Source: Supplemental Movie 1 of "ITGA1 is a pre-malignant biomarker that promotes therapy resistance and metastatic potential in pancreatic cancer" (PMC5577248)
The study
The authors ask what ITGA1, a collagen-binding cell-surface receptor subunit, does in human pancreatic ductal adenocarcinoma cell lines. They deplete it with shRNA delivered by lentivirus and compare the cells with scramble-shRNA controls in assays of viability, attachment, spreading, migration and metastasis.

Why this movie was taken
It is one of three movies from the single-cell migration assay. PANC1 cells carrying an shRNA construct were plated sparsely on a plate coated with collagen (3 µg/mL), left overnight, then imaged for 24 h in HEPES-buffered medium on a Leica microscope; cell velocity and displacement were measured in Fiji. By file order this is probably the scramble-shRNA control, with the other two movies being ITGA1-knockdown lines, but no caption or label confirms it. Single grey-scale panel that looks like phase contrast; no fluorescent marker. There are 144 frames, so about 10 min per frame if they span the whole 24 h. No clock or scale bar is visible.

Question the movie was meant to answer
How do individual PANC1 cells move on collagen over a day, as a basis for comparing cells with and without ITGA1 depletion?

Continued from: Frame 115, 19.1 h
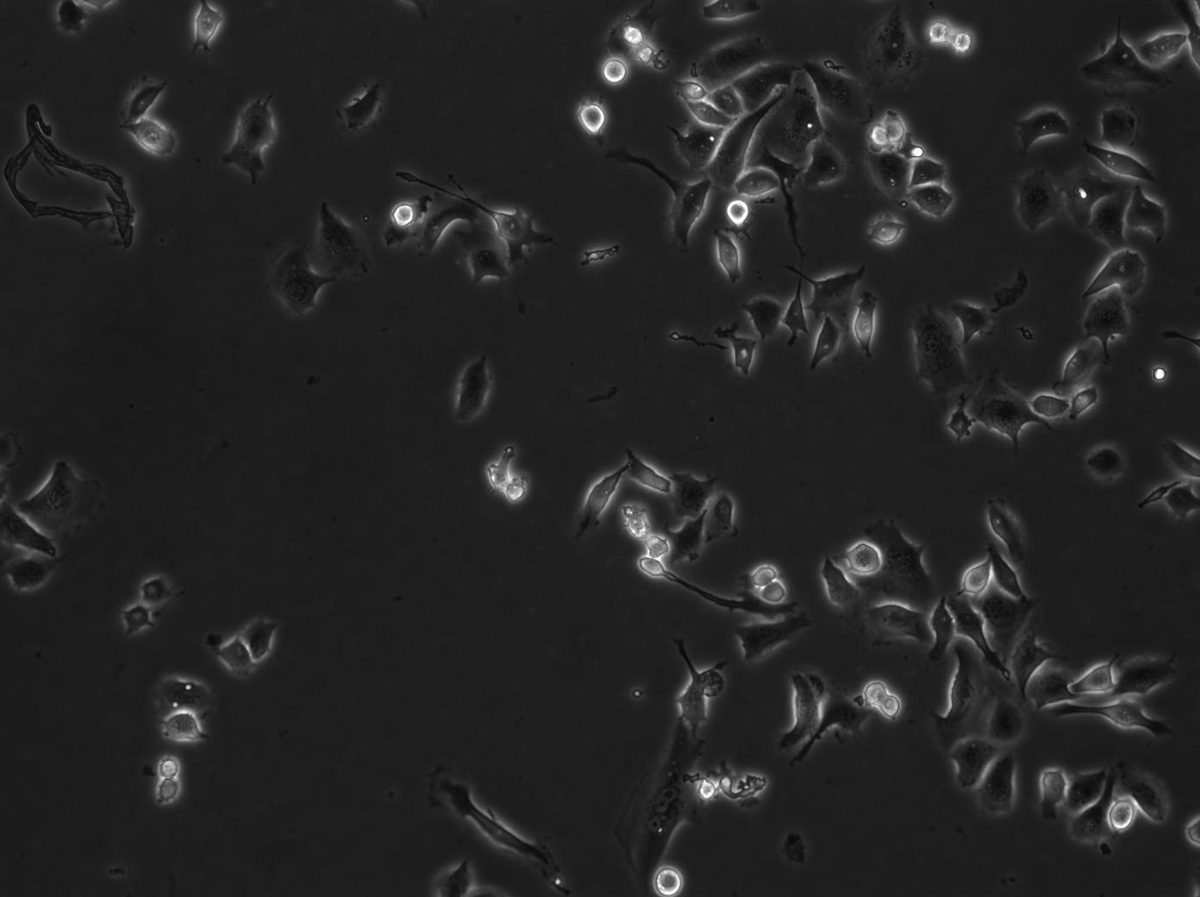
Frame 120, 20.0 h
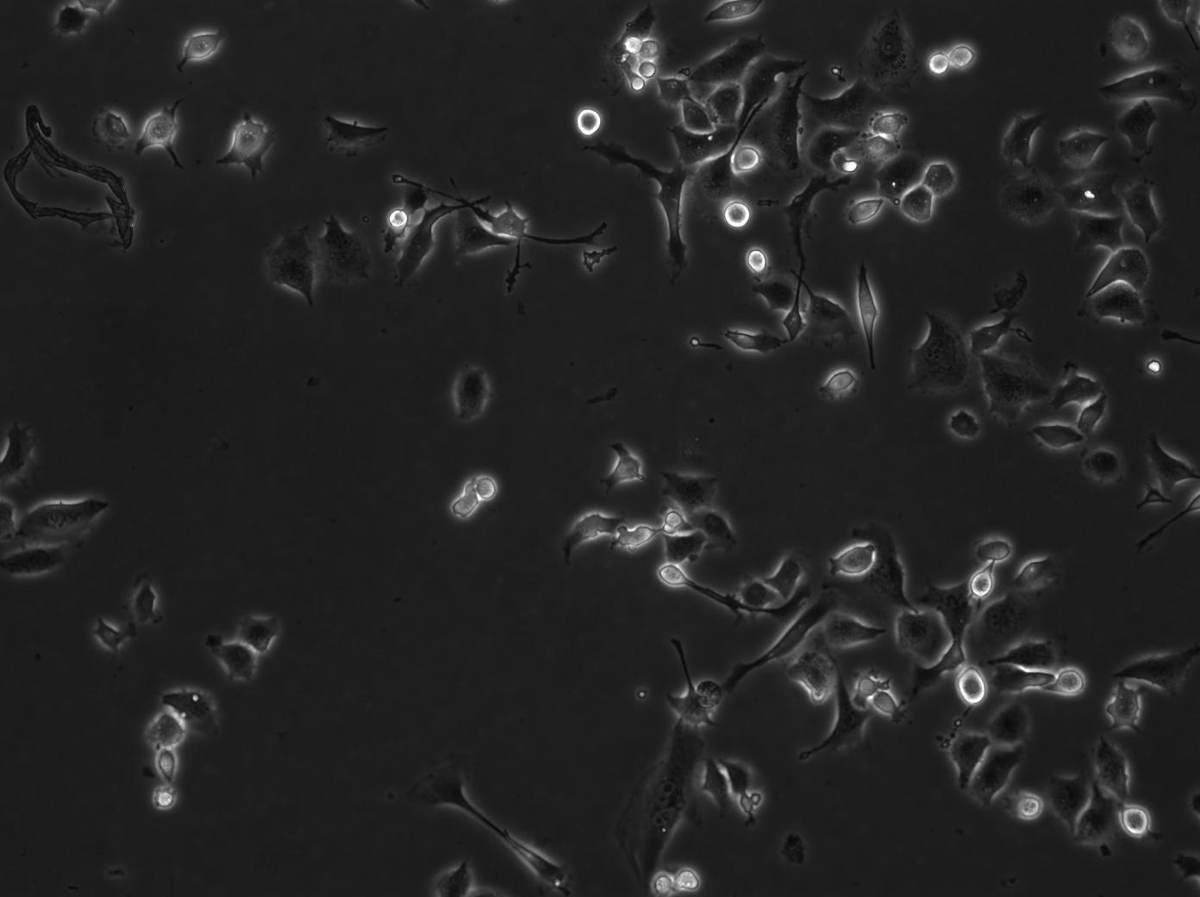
Division outcomes are now becoming clear: most of the blebbing cells survive. The isolated central ball stays ragged until about 19.6 h, then gathers into two smooth bodies by 20.0 h. The neighbouring cell in the central group draws its lobes into a string ending in two bodies joined by a thin strand, probably a late cytokinetic bridge. The fragmented cell beside the large lower-centre cell flattens into what look like two spread cells with a few lobes attached, so my concern about its death now looks wrong. Two pairs that had split cleanly, at upper right and right of the lower-centre cells, bleb at 19.3–19.6 h and then calm, so cortical instability can follow furrowing too.

A spindle beneath the upper cluster rounds within about 20 minutes, probably entering mitosis. Among crawlers, one cell leaves its spindle neighbour after 19.5 h, while a left-central cell sends out two long processes at an angle, which may divide its traction rather than propel it.

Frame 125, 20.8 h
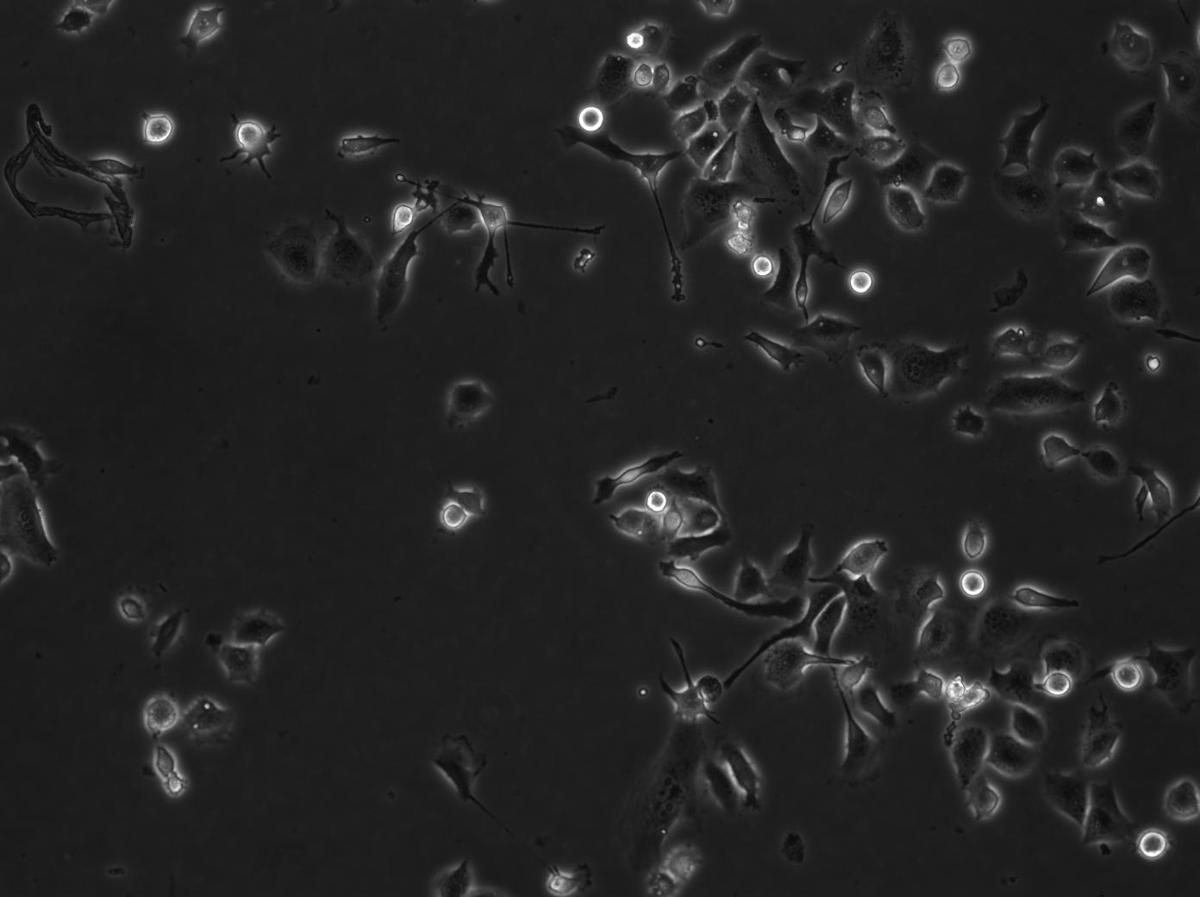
Grip at both ends is now pulling one crawler apart. The lower-centre spindle, a compact crescent at 18.1 h, has stretched between a ruffled, fan-shaped end that pulls away and an opposite end that holds the thicker body; the link between them thins to a thread from 20.1 h, and the thicker end rounds up by 20.8 h. With both ends adhering, traction goes into stretching the cell instead of moving it. The forked cell beside the upper cluster likewise leaves a thin, beaded process, so rear release lags.

Rounding interrupts other crawlers. The free spindle below the upper cluster collapses into a ball between 20.0 and 20.3 h and stays round, while the two star-shaped cells at upper left also round up, one held by radiating retraction fibres; none has divided. A ball below the upper cluster splits cleanly by 20.6 h but its daughters bleb by 20.8 h, again placing cortical instability after furrowing. Its neighbour spreads from 20.3 h, then rounds again by 20.8 h without dividing, more like unstable adhesion than mitosis. In the lower-right cluster a smooth ball bursts into lobes; turbulent division is likely, but undecided. The isolated central pair recovers unequally: one daughter has flattened while its sister remains round.

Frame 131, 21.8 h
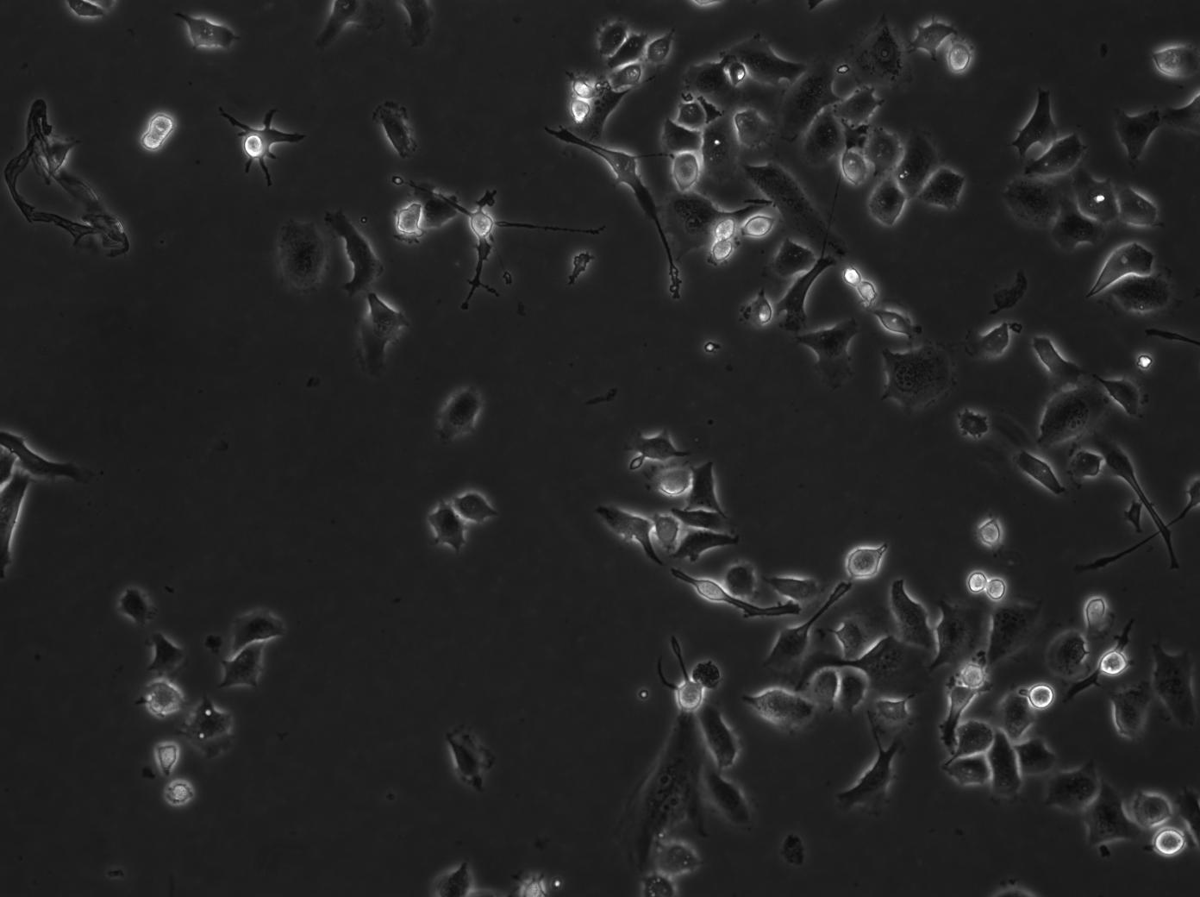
The lower-centre crawler has torn in two. Its thread parts between 20.8 and 21.0 h; the fan-shaped part draws in the stub and keeps changing shape and ruffling, while the thicker part respreads away from it. One outline has become two active parts without forming a mitotic ball first. Crawling cells elsewhere are known to fragment like this (PMC2645504), but whether both parts hold a nucleus cannot be seen.

Several rounded cells pass through division. The ball below the upper cluster is two bodies by 21.5 h, and the ball above the lower-right cluster splits cleanly between 21.7 and 21.8 h. The upper-left ball elongates and narrows in the same interval, probably the start of furrowing. The ball at the upper cluster's edge bursts at 21.1 h and draws into bright bodies by 21.8 h. The lower-right ragged cell remains undecided. The isolated central pair's slower daughter has flattened, so its sister simply re-adhered sooner.

A large flat cell on the right releases its rear between 21.3 and 21.5 h and broadens. The forked cell's cytoplasm swells into its anchored process as its side arm thins, so that process is not simply an abandoned rear. A long spindle beside the central group widens at its formerly thin end, a possible start of reversed polarity.

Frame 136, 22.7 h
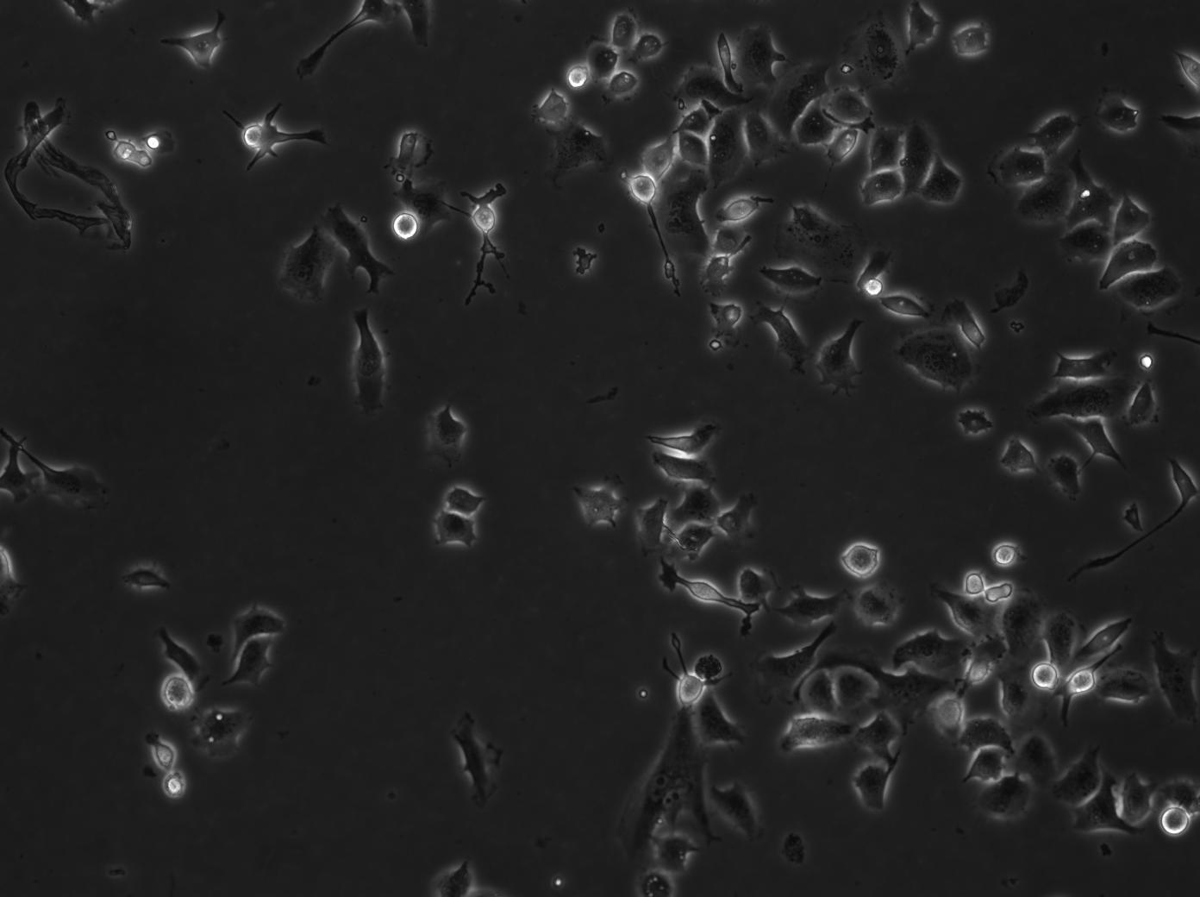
Cytokinesis and sudden rear release again change how cells hold the collagen. The upper-left ball that had narrowed bursts into lobes by 22.0 h and gathers into a small cluster of rounder bodies by 22.7 h. That order, elongation before blebbing, fits pressure venting during furrowing better than death, though the daughters have not spread. The pair above the lower-right cluster blebs after splitting, at 22.0–22.3 h, then calms. The lower-right ragged cell also subsides, and dim, spreading cells lie in its place by 22.2–22.5 h, which favours division over death.

Sister cells can differ sharply. Of the pair born below the upper cluster at 21.5 h, one body spreads by 22.5 h while the other stays a bright ball against it, and the pair at the cluster's edge is uneven in the same way.

The left-central cell's long side process breaks between 22.2 and 22.3 h: a thin stub recoils toward the body and the tip stays on the collagen as a small speck, so this anchor outlasted the process. Its neighbour becomes a smooth ball, probably entering mitosis. On the right, a spindle rounds by 22.2 h, then spreads by 22.5 h without dividing, as expected when contraction frees a rear and protrusion restarts. Two bright balls in the lower-right cluster remain undivided.

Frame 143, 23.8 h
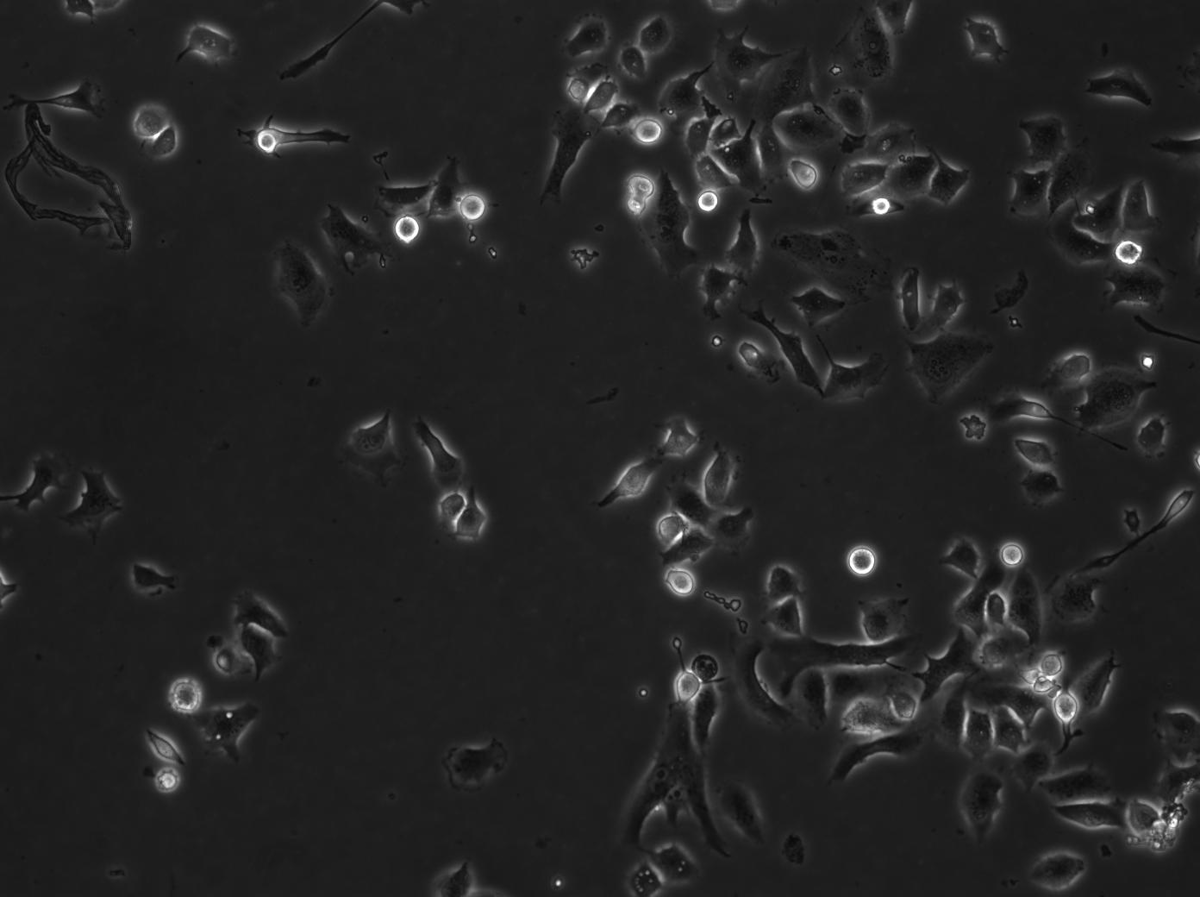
Cells end the day as they have spent it, alternating between crawling, which needs grip, and rounding, which gives it up. The upper-left cluster of lobes resolves to two bodies by 23.0 h and two daughters flattened together by 23.5 h, confirming turbulent cytokinesis. The forked cell in the upper cluster withdraws its remaining tail by 23.0–23.2 h, becomes a ball and turns lobed by 23.8 h, probably starting to divide.

Two others round up messily: the left-central cell with several processes and the long spindle beside the central group each leave beaded fragments on the collagen, suggesting that processes broke before their adhesions released. By contrast, the left-central spindle pulls in its rear by 23.5 h and fans out.

At the lower-right corner a ball bursts by 23.5 h into many small, bright fragments and stays so, and one of the two bright balls above it also turns lobed; earlier recoveries favour division, but death is a real possibility. Tracked velocities therefore probably mix crawling with mitotic pauses and tethering. Nothing in this field separates ITGA1's part in the grip from that of other collagen receptors.

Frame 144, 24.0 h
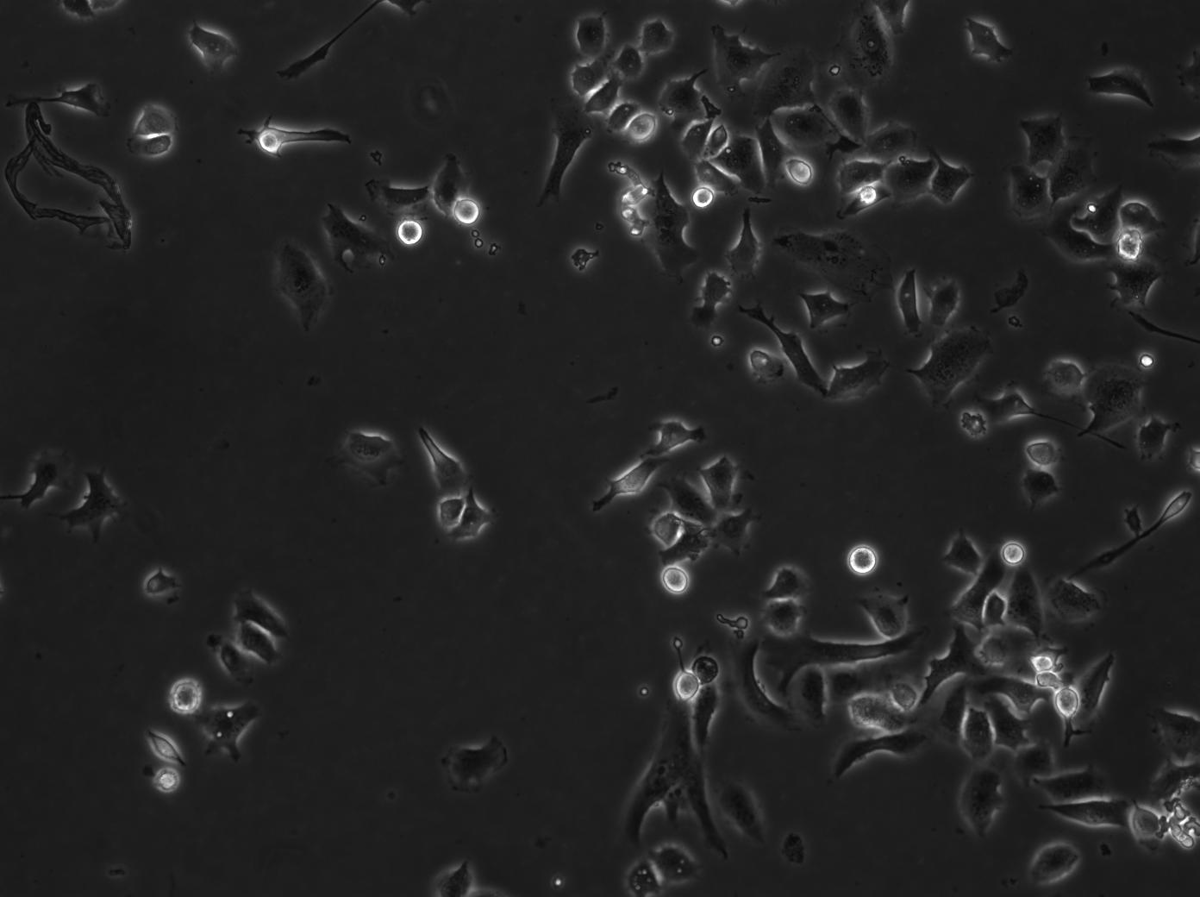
Cells keep trading grip for division up to the last frame, so several fates stay open. The lobed cell at the upper cluster's edge has become a ragged string of bright bodies with a beaded strand. Turbulent cytokinesis is likely, as in earlier cells that looked like this, but death cannot be excluded. The lower-right fragments have not gathered, so that cell also remains undecided, and the isolated smooth ball is still undivided.

Re-adhesion continues elsewhere: the upper-left pair now meets along a straight boundary, and a bright ball in the upper cluster dims as it spreads.

Among crawlers, the cell touching the long spindle below the upper cluster loses its thin upward process without an obvious remnant, probably by clean release, while a large flat cell nearby pulls its margin into a new pointed shape. A small lower-left spindle contracts and thickens, but the movie ends too soon to tell rear release from mitotic rounding.

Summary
PANC1 cells move by alternating grip and release. They are known to push the front out with actin, hold collagen through integrins and pull the rear in with myosin, although no molecule was labelled here. After a night on collagen most cells were spread and many polarised (0.0 h). Movement was uneven: cells crawled, stalled with an end anchored, then lurched as the rear came free (4.4–4.7, 7.4–7.7 h). Some tails retracted cleanly (17.1–17.3 h); others thinned and broke, leaving pieces on the collagen (about 18.0, 22.3 h), and one crawler tore into two active parts (20.8–21.0 h). Freed cells often fanned out or repolarised (13.1–13.6, 16.4 h).

Rounding repeatedly stopped crawling. Many balls became two bodies and re-spread, including the huge flat cell (rounded at 5.9 h, two bodies by 7.9 h, daughters flat by 8.9 h). Others re-spread undivided. Many divisions were violently blebbing yet survived (1.2–2.7, 12.6, 16.8, 20.0 h). The cell-covered area rises from about 17% to 23% of the field, from division, spreading and possibly immigration. A few cells' fates stayed open.

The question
The movie answers this partly. Individual cells crawl intermittently, changing shape, with pauses for tethering, contact with neighbours and rounding. In automatic tracks of isolated outlines, corrected for drift, the median net displacement in 2 h was only about a fifth of a cell diameter (about 11 pixels), and directions showed no clear shared bias. The same measure gave about 4 pixels in each of the two companion movies, so cells here travel roughly 2.5 times farther. That is what one would expect if this is the control and ITGA1 loss slows migration, but the labels are unconfirmed, the scale is assumed equal, and only one field of each was compared, with this one more crowded. Absolute velocity cannot be given: there is no scale bar and the timing is inferred. Other receptors matter too, since α2β1 is reported to mediate much of pancreatic cancer cells' response to type I collagen (PMC2361410). Tracking should separate crawling from mitotic rounding, and isolated cells from grouped ones.

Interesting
First, many dividing cells bleb violently, during or after furrowing, then recover (1.2–2.7, 7.2–7.9, 15.9–17.0, 19.3–20.0 h). Weak membrane–cortex attachment or high cortical tension could explain this; losing the membrane–cortex linkers CLIC1 and CLIC4 causes abnormal polar blebbing in other dividing cells (PMC6933522). I am confident of the recoveries, not the cause. Image membrane, myosin and chromatin, add a caspase reporter, and alter ezrin or myosin activity.

Second, some processes break before their adhesions release, and the parts can stay active (the piece shed near 5.9 h, spread by 7.9 h; the cell torn at 20.8–21.0 h). Adhesion may outlast membrane strength. In other cells retraction fibres break and leave integrin-anchored vesicles, and raising integrin α1 increases these on collagen IV (PMC5674152), so ITGA1 could plausibly affect what is left behind. Breakage is clear; which parts hold a nucleus is not. Label DNA, membrane and paxillin, and vary collagen density, ITGA1 and ITGA2.

Third, rounding and re-adhesion last very different times. One ball stayed round from about 1.5 h and split near 4.9 h; another rounded at 3.4 h and split near 7.2 h. Daughters of the left spindle, two bodies by about 11 h, lay flat together only by 16.3–17.0 h, and sisters can differ (21.5–22.7 h). Mitotic delay or slow integrin reactivation is possible. The variation is clear, the mechanism uncertain. Use histone and cell-cycle reporters with active-β1 imaging, and compare ITGA1 knockdown.

